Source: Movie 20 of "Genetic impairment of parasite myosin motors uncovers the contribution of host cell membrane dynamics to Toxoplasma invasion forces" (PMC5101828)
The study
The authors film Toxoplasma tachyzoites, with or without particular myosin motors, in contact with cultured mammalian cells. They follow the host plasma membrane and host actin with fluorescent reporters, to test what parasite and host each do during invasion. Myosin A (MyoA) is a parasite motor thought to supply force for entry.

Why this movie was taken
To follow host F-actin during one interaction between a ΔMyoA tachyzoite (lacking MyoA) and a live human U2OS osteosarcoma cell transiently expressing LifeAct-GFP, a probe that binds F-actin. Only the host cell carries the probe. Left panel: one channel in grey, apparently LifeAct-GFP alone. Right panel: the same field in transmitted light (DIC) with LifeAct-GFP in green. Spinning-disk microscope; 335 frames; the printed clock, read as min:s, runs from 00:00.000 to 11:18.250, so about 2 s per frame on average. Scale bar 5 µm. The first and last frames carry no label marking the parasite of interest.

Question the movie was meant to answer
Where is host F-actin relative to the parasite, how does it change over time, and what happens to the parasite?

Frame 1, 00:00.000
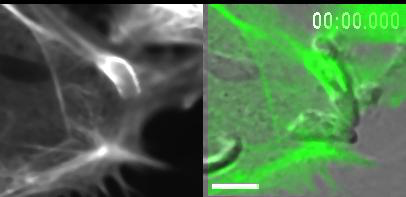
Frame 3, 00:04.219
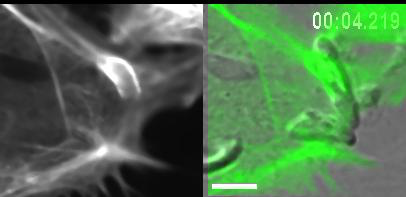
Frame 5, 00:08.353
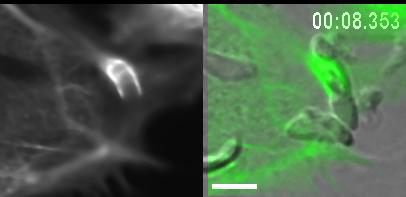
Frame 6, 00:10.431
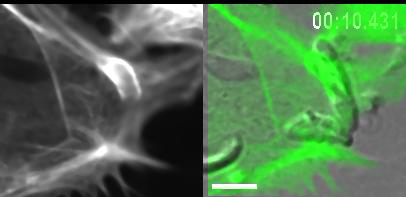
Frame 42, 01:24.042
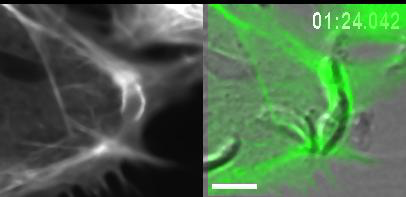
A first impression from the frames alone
The mouth of the actin pocket turns with the parasite through roughly half a circle, always in the same sense. Seen: the opening first faces the nearby cell-free gap, then turns toward the lower edge bundle (01:56), the cell body (03:31) and finally away from the bundle (05:59-06:46). The parasite's rear goes round the same way. The notes describe separate swings, but together they make a largely one-way turn of about 150-180 degrees in both partners. The pocket also moves several micrometres while the main edge bundle stays in place. Inference: host actin is not a fixed anchor. The pocket is either dragged around by a persistent junction or continuously rebuilt on new sides of the parasite. Known from other work: tachyzoite motility is chiral, and parasites twist when a vacuole closes, so one sense of rotation might reflect residual parasite torque. Pulling by the attached neighbour is a competing explanation.

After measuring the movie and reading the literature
Host actin pocket and trapped parasite swing together
A motor-deficient Toxoplasma parasite stuck by its tip in a host-cell actin pocket swings about half a turn with the pocket, as the original paper already shows, and the direction is not fixed because it reverses later in this event and within two similar ones.

What speaks against the finding comes first. The direction of turn is not fixed. In this event the parasite swings back about 50 degrees after frame 250, outside the stated window. In both other events with a large swing the sense also reverses: Movie 17 goes anticlockwise and later clockwise, and Movie 19 clockwise and later anticlockwise. That is 3 of 3 swinging events among 6 movies viewed, all hand-read. No test that could show the cause, such as inhibiting host or parasite actin during the swing, is available in these movies.

Within its window, the observation is real. A tachyzoite lacking MyoA sits with its tip in a bright host F-actin pocket. From frame 1 to 202 its long axis turns about 173 degrees clockwise with no reversing landmark step. The pocket turns with it, by about 130 degrees measured from the rim gap or about 195 from its outline. The late pocket angle is weakened by a focus jump at frames 176-182. Drift is not the cause: the edge bundle's node moves about 1 um, the pocket about 5 um.

The two partners are not one rigid body. At frames 132-175 the rear is nearly still while the pocket moves. At frames 184-240 the rear swings about 79 degrees while the pocket hardly moves.

An attached neighbour moves with the rear until about frame 110 and may pull it or be pushed. The turn continues after their tips separate, and in Movies 17 and 19 large swings occur with no attached neighbour for most of the run. A neighbour is not required, though it may contribute here.

The first reader's point that host actin is not a fixed anchor is supported. The suggested link to chiral parasite torque is not. The best account is a mobile host membrane tube that grips and swings the tip. That host actomyosin supplies the force is untested here.

The paper already gives this account. Fig. 7d is this movie, with curved arrows along the same course. The figure title says the stretch 'rotates the zoite backward', and the discussion says the tube 'spun and dragged the parasite'. Fig. 8 shows myosin II and Arp2/3 at tube bases. Fig. 6 and Fig. S1 do not test rotation. Only the angles, the late decoupling and the count of reversals are added, so the score is low.

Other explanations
1. Attached neighbour pulling or pushing (about 0.2 as main driver). For: its tip stays within 0.2-1.7 um of the held rear from f1 to f108 and moves with it. Against: separation 1.2 um at f116, 3.4 at f152, 4.4 at f202, while the turn continues; 2 of 2 other swinging events need no attached neighbour. Who drives whom before f110 is unknown.
2. Residual chiral parasite torque fixing the sense (about 0.05). For: motile tachyzoites rotate during entry (PMC4316648). Against: 3 of 3 swinging events reverse sense. Movie 20 clockwise, then anticlockwise after f250; Movie 17 anticlockwise before about f150, clockwise from f245; Movie 19 clockwise at about f110-161, then anticlockwise. The early Movie 19 end assignment is less certain. In-plane swing is also not long-axis spin.
3. Pocket rebuilt on new sides of a still parasite (about 0.1). Against: the parasite axis itself turns. For: the pocket shortens and changes shape at f140-184. Turnover not testable here.
4. Focus or drift artefact: rejected for f6-175; a real confound for the pocket angle at f176-190.

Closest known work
PMC5101828 (source, opened in passages and figures): same event, same rotation, host-driven account. Left over: the angle numbers, late decoupling of rear and pocket, and the count of reversals.
PMC4316648 (opened, passages): same last author; rotational parasite progression through a junction anchored in host cortex; differs as parasite-driven rotation in entry.
PMC11631758 (search abstract only): parasite actin-flow model of helical, circular, twirling and pendulum gliding; no host pocket.
PMC3954763 (opened by term search, no match for rotation words).
Published work on parasite twisting at vacuole closure was searched for and not found here; recalled only, so not used as a test.

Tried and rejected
My first draft said each event keeps one sense of rotation; checking the earlier parts of Movies 17 and 19 showed reversals in both, so that is withdrawn. Automatic angle tracking in Movies 17 and 19 gave unusable jumps; replaced by hand reading. Rim-gap angle uncertain at f57 and f217-225 (18-33 deg). Lowest-threshold hull axis flips after about f165; hull noisy at f124-175 where edge actin merges. Pocket-versus-parasite lead/lag not resolved. A failed drift call was rerun.

